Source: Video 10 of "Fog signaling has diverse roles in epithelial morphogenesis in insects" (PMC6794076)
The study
The authors examine what the Fog signalling pathway does in early embryos of the beetle Tribolium castaneum, using live imaging, gene expression and RNAi knockdown, with comparisons to other insects.

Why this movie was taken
It is part of the description of normal serosa (an extraembryonic tissue) development, made before testing Fog there. It shows a wildtype embryo, lateral side, during germband formation. Green is GAP43-YFP, a cell membrane marker expressed transiently from injected mRNA. Serosa cells at or near the boundary between the serosa and the germ rudiment (future embryo and amnion) were tracked by hand and marked with coloured dots by their starting row: pink closest to the boundary, then blue, then orange. Only cells visible from the first frame are marked. Single panel: confocal maximum intensity projection of one egg hemisphere, anterior left, ventral down. The printed clock runs from 0 to 270 min; frame interval and scale are not given for this movie.

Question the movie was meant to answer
How do serosa cells near the boundary behave relative to their neighbours and to the boundary over this period?

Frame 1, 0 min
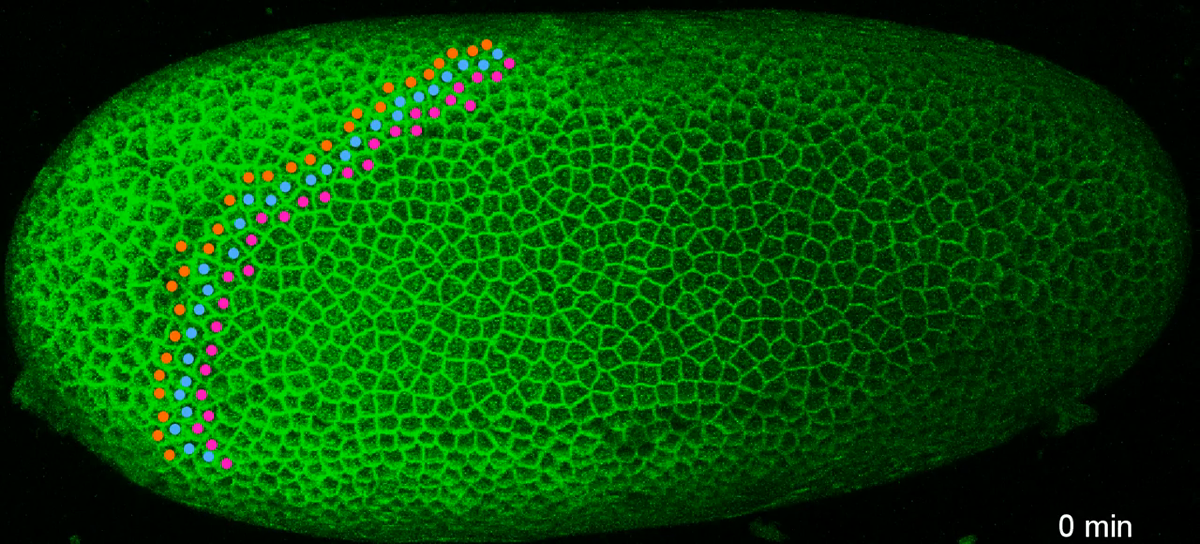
The Tribolium blastoderm is still a continuous epithelium over the yolk, with its fates assigned but little morphological separation between them. GAP43-YFP outlines cells from pole to pole, and no fold, gap or overgrowing tissue edge interrupts the sheet on this side. The anterior-dorsal cap is presumptive serosa, while the larger ventral and posterior region is germ rudiment, which will give embryo and amnion. The boundary runs obliquely, lying near the anterior pole ventrally and further back dorsally.

In earlier work on this beetle, serosa cells stop dividing, become polyploid and flatten into a squamous sheet, while the germ rudiment condenses and folds inward. The serosa then spreads around the egg and closes ventrally over the embryo. This requires a long boundary to shrink to a small rim, so its cells must narrow, leave the edge by exchanging neighbours, or both. Tracking tests which they do.

For now, the three tracked serosa rows lie in order, parallel to the boundary, each nearly one cell wide. Marked cells are compact and about as wide as nearby rudiment cells, so serosal flattening has barely begun here. The stronger anterior membrane signal probably reflects uneven spread of the injected mRNA rather than fate.

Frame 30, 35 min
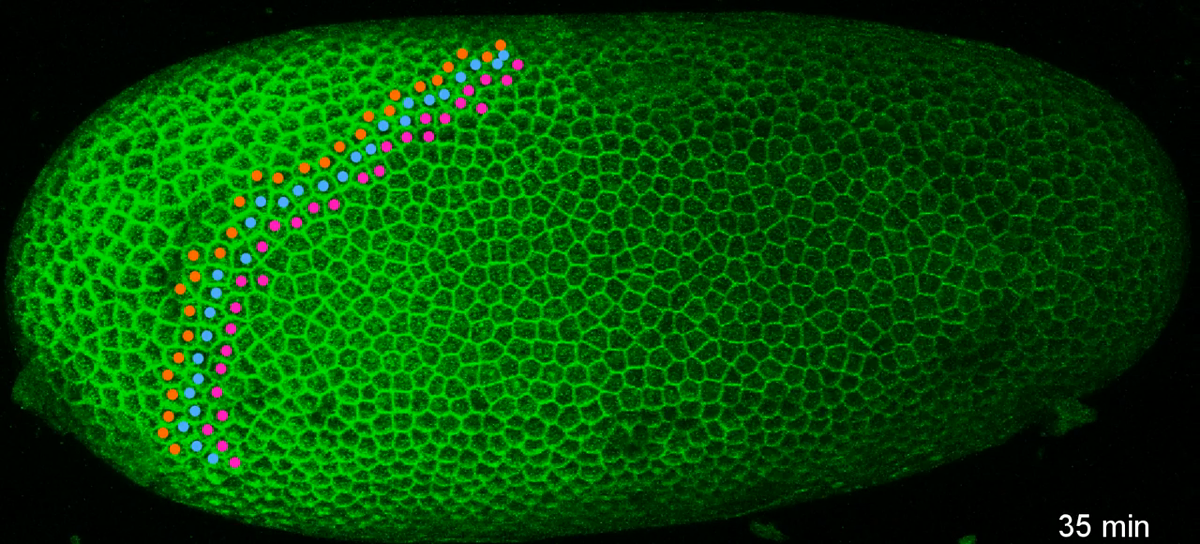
The serosa has begun a slow shift toward the posterior, and its edge cells are moving as a coherent sheet. Over 35 min the tracked cells advance gradually by about half a cell width while the egg outline stays put, so this is tissue movement rather than egg drift. The lateral middle of the boundary advances slightly more than its ends.

The three rows keep their order, and most marked cells keep the same neighbours. The boundary is therefore not yet losing cells through intercalation, nor are its cells clearly narrowing. Behind them, the anterior serosa cells show clearer and somewhat broader outlines, consistent with early flattening, though focus or surface relief in the projection could contribute.

The germ rudiment remains a compact, unfolded epithelium. The small advance probably reflects serosal expansion, rudiment contraction pulling the serosa, or both; these positions alone cannot separate them.

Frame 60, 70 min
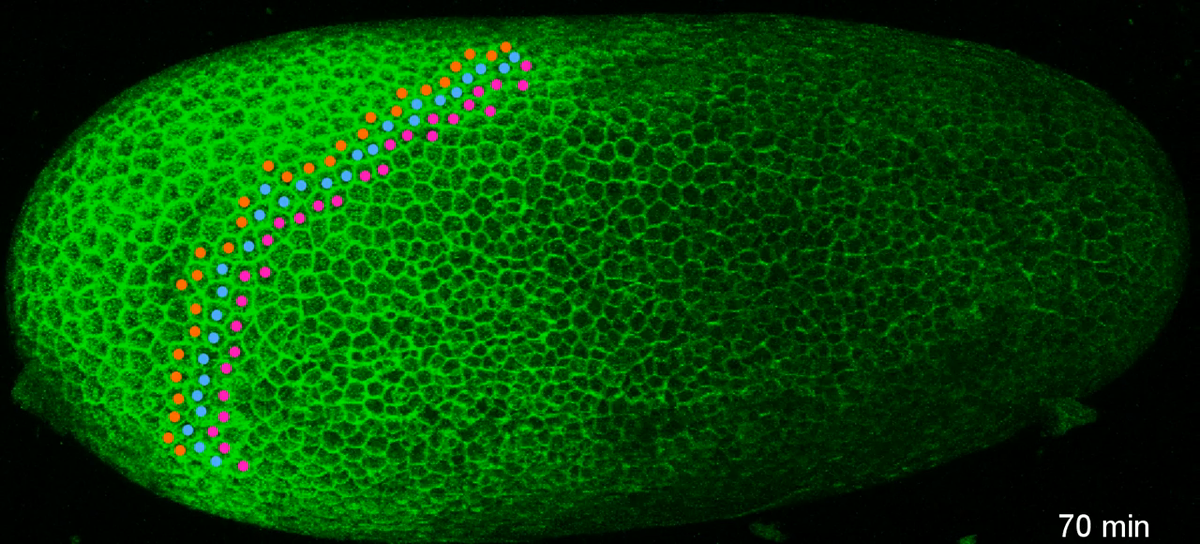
The main event now is in the germ rudiment, which is losing its regular packing while the serosal edge barely moves. Rudiment cells begin to round up at about 45-50 min, and at 55 min the first patches of small, uneven profiles appear low on the flank, toward the ventral side. The patches then spread through the middle and posterior rudiment, so by 70 min most of that region shows crowded profiles with broken GAP43-YFP outlines. Rudiment cells close to the serosa are the last to change.

A round of division is the likeliest cause: mitotic cells round up and split into smaller daughters. In other work, mitoses occur in the rudiment at the onset of gastrulation (PMC13569860), while the serosa spreads without dividing (PMC7645651). No single division can be followed here, so early apical constriction, or membranes leaving the focal plane, could contribute. No fold is visible.

The tracked serosa cells shift posteriorly by less than half a cell width. Their rows stay in order with neighbours largely unchanged, so the boundary still shows no clear loss of cells or narrowing. Remodelling within the rudiment has therefore begun before major boundary movement.

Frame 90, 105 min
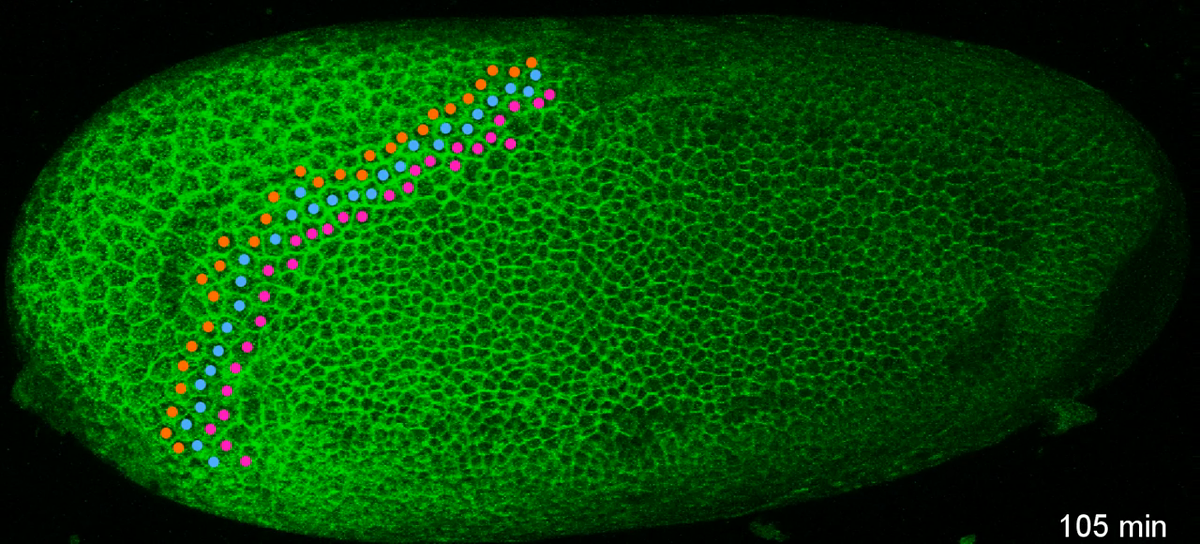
The germ rudiment has finished its disordered phase and is starting to change shape. By about 90 min its broken GAP43-YFP profiles have resolved into a tight mosaic of polygons clearly smaller than the earlier cells. That recovery supports the round of division proposed earlier over focus loss or apical constriction. Serosa cells lack this change and the anterior ones look broader, so cell size now sharply separates the tissues.

From about 90 min the posterior end of the rudiment pulls away from the egg shell, leaving a dark, smooth-edged crescent inside the unmoved egg outline. This matches the posterior retraction that accompanies pit formation in this beetle (PMC13569860). Just anterior to it, a second depression sharpens within the rudiment, small cells crowd its anterior margin, and the cells between depression and crescent become drawn out, as expected if the sheet is beginning to fold inward.

The serosal edge advances about one cell width laterally, while its ventral end hardly moves. Its dorsal end also shifts ventrally by about a cell width, at roughly twice the pace after 95 min, as expected if the rudiment is condensing, though serosal spreading could contribute. Rows keep their order. Boundary cells at the lateral bend sit slightly closer together, hinting at narrowing, but no clear departure from the boundary is visible.

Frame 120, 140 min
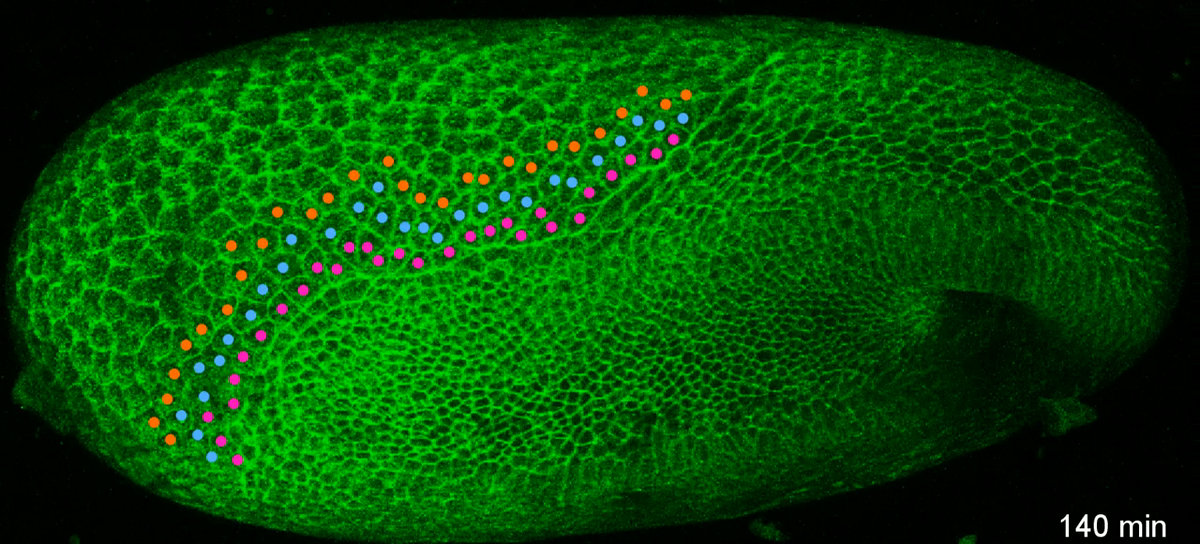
The germ rudiment is condensing and folding inward, and the serosa expands as it goes. The inner depression and the posterior gap merge at about 130-135 min into one sharp-edged cavity ventral to the pole. Small rudiment cells converge on its inner margin, while larger dorsal cells, probably dorsal ectoderm and some presumptive amnion, cover the pole again. The retraction from the shell is therefore partly reversing there while the tissue folds in and rolls around the pole.

The dorsal serosal edge sweeps posteriorly by about five cell widths, at about double its earlier speed from 105-110 min and faster still later, while its ventral end stays almost fixed. In other work, an anteroventral cluster of cells stays attached to the vitelline membrane (PMC13569860), which could anchor that end. By 140 min the boundary is smooth and sharply outlined, and rudiment cells beside it are stretched along it, suggesting tension. Myosin accumulates along this boundary in other work (PMC7645651), but GAP43-YFP cannot show it.

Serosa cells broaden strongly, spreading the tracked rows apart by roughly a third at the lateral bend. Boundary cells remain more crowded there, but the dorsal ones are more widely spaced, so narrowing is local and the tracked edge has lengthened overall. Row order largely holds; staggering among edge cells may precede rearrangement, but I see no clear departure.

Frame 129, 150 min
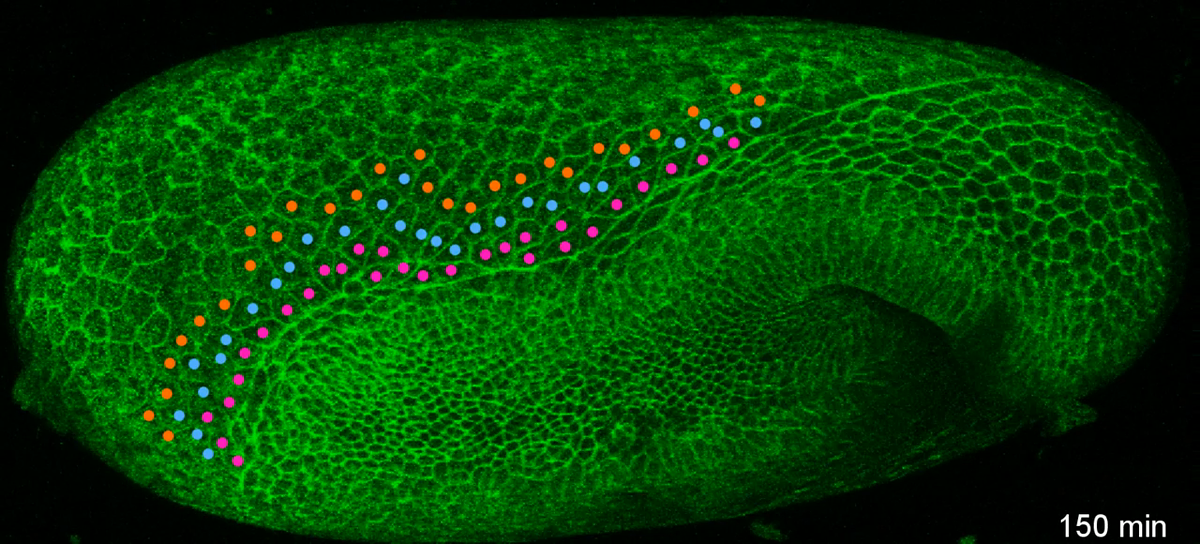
The serosa is thinning quickly while its edge begins to rearrange at the lateral bend. Thick GAP43-YFP borders between serosa cells become fine lines around broader profiles, as expected if their side walls shorten during flattening.

Along that bend, edge cells that sat side by side now stack one behind another; one adjacent pair is set back from the smooth boundary, with other edge cells closing in front of it. This strengthens the hint of rearrangement at 140 min: edge cells are probably being displaced from the boundary by intercalation, though broken contacts are hard to resolve. Dorsally, edge cells instead spread apart as they sweep posteriorly, while the ventral end stays put. The tracked edge therefore still lengthens overall.

In the rudiment, the posterior cavity enlarges and its inner margin moves steadily anteriorly. The dorsal epithelium over the pole broadens and is drawn around as the embryo folds in. This sheet was long called amnion, but fate mapping shows that much of it becomes dorsal embryo (PMC6047830), so its broadening here cannot be read as amnion flattening alone. Rudiment contraction and folding probably pull on the dorsal serosa while it spreads, but the movie does not measure force.

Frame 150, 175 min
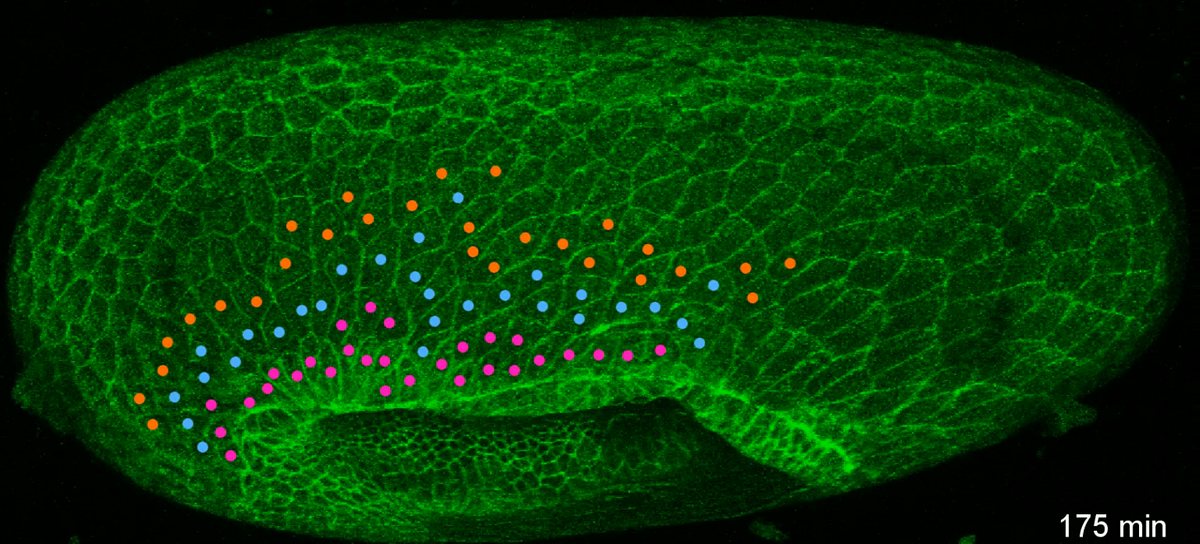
The serosa has wrapped over the posterior pole, and its edge is becoming a rim closing ventrally over the embryo. The dorsal boundary crosses the pole at about 155-160 min, then the posterior rim advances rapidly toward the head. The broad cells of the dorsal epithelium disappear from the pole, and a bright band of them beneath the serosal edge turns inward, consistent with an amniotic fold. By 170-175 min, this folded edge also overhangs the small embryonic cells along the flank. The cells turning under probably include dorsal embryo as well as amnion.

The serosal cells broaden further, and those behind the posterior rim lengthen toward it, as if stretched. Along the lateral bend, edge cells narrow along the boundary, and several original edge cells now lie behind others. This strengthens the evidence that intercalation removes cells from the boundary, although individual contact losses remain unresolved.

The tracked edge, which had been lengthening, is now roughly a fifth shorter, so narrowing and departure together probably shrink it. All its marked cells remain in view, so the shortening is not a loss of marks. Rim tension, embryo folding and serosal spreading could all contribute; membrane labelling cannot separate their forces.

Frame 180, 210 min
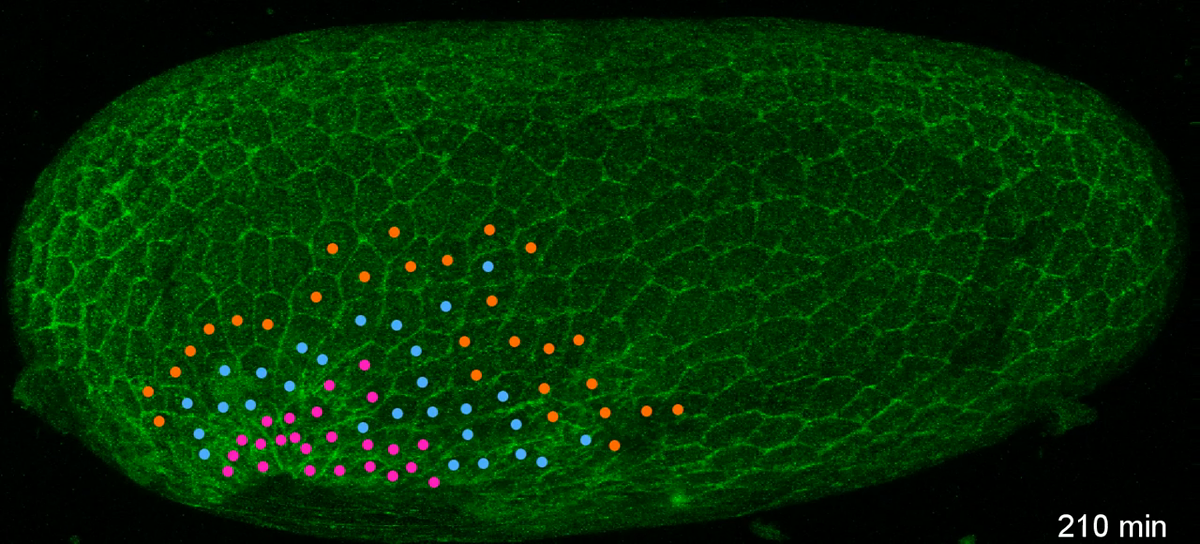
The serosa is closing over the embryo, and its edge is shrinking largely because cells leave it. The posterior rim keeps sweeping toward the head, shortening the opening, while the anterior edge barely moves. At about 185-195 min the head end also gains a sharp rim, and the small head cells there pass from view. By 210 min only a shallow strip of opening remains at the ventral margin; closure itself lies out of view.

The original edge cells pack into a cluster several cells deep behind the head-end rim. Their span shortens by about a fifth to a quarter by 190 min, with all of them visible, and by more than half at 210 min; part of that later drop arises because five of the 29 leave the visible marked set, the posteriormost probably passing around the ventral side. The depth of the cluster supports intercalation strongly, since narrowing alone would leave a single row. In other work, about 75 edge cells fall to five or six as cells with more myosin shorten their rim edge and are evicted (PMC7645651); membrane labelling cannot show that cause here.

From about 185 min the sheet no longer advances smoothly but shuttles back and forth across the flank, recoiling dorsally at 185-190 and 195-200 min. Pulsed contraction of underlying embryo and yolk is a possible cause. Posterior serosa cells change from long, stretched profiles to broader polygons, probably as flattening continues and anisotropic tension eases, but stay elongated near the rim.

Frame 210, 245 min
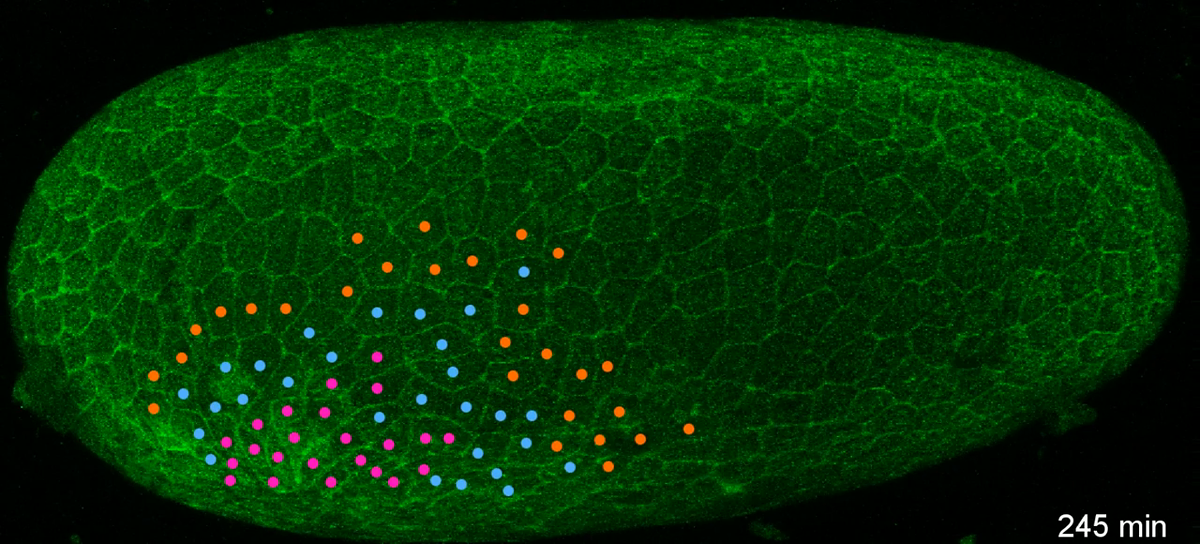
The serosa is completing closure on the visible side, and the cells that crowded around its rim are starting to relax. The shallow opening at the ventral margin persists to about 215 min, then shrinks and is gone by about 230 min, leaving serosal membrane across that margin. Final sealing may lie out of view.

The lateral and posterior sheet still shuttles dorsally and ventrally by roughly half a cell width until about 230 min, while the egg outline stays fixed; it then becomes quiet as the opening disappears. Germband and yolk pulsate in this beetle just after closure in other work (PMC6047830), so they may be shaking the serosa from below, but rhythmic pulling at the rim is also possible. Over the whole interval, cells just posterior to the opening are drawn toward the head and ventrally, while more lateral cells drift posteriorly and anterior ones barely move. These opposing net movements argue against egg rolling and suggest convergence on the closing rim while the rest of the sheet spreads.

The tightest original edge cells spread by about a third and stay several cells deep, with second-row cells among them. Narrowing is thus partly reversible, whereas rank changes persist, supporting intercalation. Posterior profiles become more polygonal, probably as tension eases, but fine membrane lines still radiate around the closure site, consistent with remaining local strain.

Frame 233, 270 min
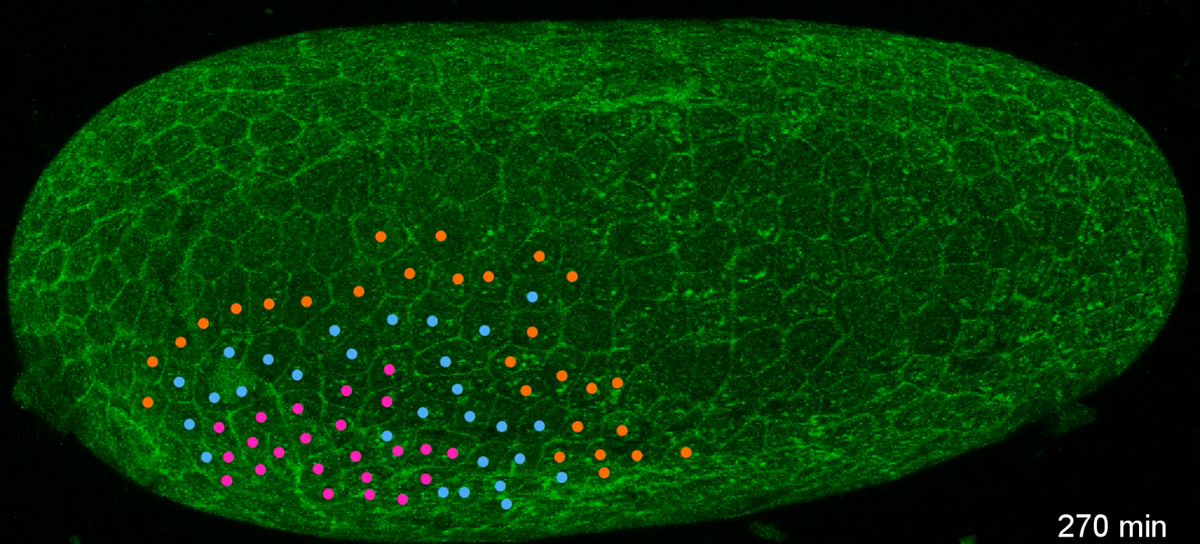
The serosa has passed from closure into settling, with no opening visible on this side. The original edge cells stay several deep around the closure site, spread only slightly further, and remain intermingled with second-row cells. Their new positions thus outlast the closing phase, supporting lasting neighbour exchange over narrowing alone; sealing itself remains out of view.

The sheet still drifts by roughly half a cell width: anterior tracked cells move dorsally, lateral ones posteriorly and posterior ones ventrally. The egg outline stays fixed and these directions differ, so the serosa is probably redistributing residual strain rather than riding on a rolling egg. Near the closure site, radiating membrane lines fade among clearer polygons, as if tension eases.

From about 260 min, GAP43-YFP spots and short streaks increase across middle and posterior serosa while cell outlines persist. They could be membrane folds, internalised vesicles or deeper membranes captured by the projection; the label cannot tell which.

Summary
The serosa envelops the embryo by coupling cell flattening to an edge that first lengthens and then shrinks, while the germ rudiment condenses and folds beneath it. From 0 to 70 min, the blastoderm stays one continuous sheet and the tracked serosa rows shift slightly posteriorly in order. Rudiment cells lose regular packing from about 50-55 min and resolve into smaller cells by about 90 min, probably through division. The rudiment then retracts from the posterior shell, a cavity deepens there, dorsal epithelium (dorsal embryo and amnion) is drawn around the pole, and serosa cells broaden strongly. The dorsal edge sweeps posteriorly, speeding up from about 105 min, while the anterior-ventral end acts almost as a hinge. The boundary crosses the pole at 155-160 min, and its rim closes toward the head. From about 185 to 230 min the sheet also shuttles back and forth. The visible opening is shallow by 210 min and gone by about 230 min. By 270 min, crowded cells have partly relaxed. Rudiment folding, serosal spreading and rim tension probably cooperate, but membrane labelling cannot separate their forces.

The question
Edge cells first move as an ordered row, then leave the boundary by exchanging neighbours. Order holds at 0 and 70 min. At 105-140 min, edge cells sit slightly closer along the lateral bend; by 150 min they stagger there, while dorsal ones spread apart. By 210 min, original edge cells form a cluster several deep; at 270 min they have partly spread but remain several deep and mixed with second-row cells. Narrowing is therefore partly reversible, whereas rank changes last. This agrees with other work, in which edge cells are evicted one by one and the serosa farther from the edge keeps its neighbours (PMC7645651). The movie clearly shows rearrangement, but only partly shows how it occurs: individual contact losses are unresolved, final closure is out of view, cells absent from the first frame are unmarked, and six of the 29 marked edge cells are no longer visible by 230 min, so late shortening of the marked edge is overstated.

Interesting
1. The rudiment's disorder at 55-90 min precedes the main folding. Division could loosen packing and ease remodelling. I am fairly confident of division, but not of this role. Nuclear and membrane imaging, with mitosis blocked acutely, would test it.

2. At 140-150 min, the boundary is smooth and adjoining rudiment cells are stretched along it, before most edge cells leave. In other work an actomyosin cable lines this boundary, is under tension, and lengthens until the boundary reaches the posterior pole before shrinking (PMC7645651), much as the tracked edge does here. A cable is therefore likely, but pulling by the folding rudiment could also straighten the edge at this stage. Confidence is moderate for tension, low for which force dominates. Laser cuts along and across the boundary at 140 min, with live myosin, would distinguish these.

3. The serosa shuttles across the flank from about 185 to 230 min and falls quiet as the visible opening disappears. Pulses of germband and yolk, or stepwise rim contraction, could drive it. Confidence in the movement is high, in either cause low; at 5 min sampling its period is uncertain. Faster imaging of serosa, yolk and rim myosin together would tell.

4. GAP43-YFP spots and streaks increase from about 260 min, after visible closure. Serosa cells might be folding or internalising surplus membrane as tension eases, but deeper membranes could also be captured. Confidence is low. High-resolution optical sections, an endocytic tracer and a second membrane marker would tell.

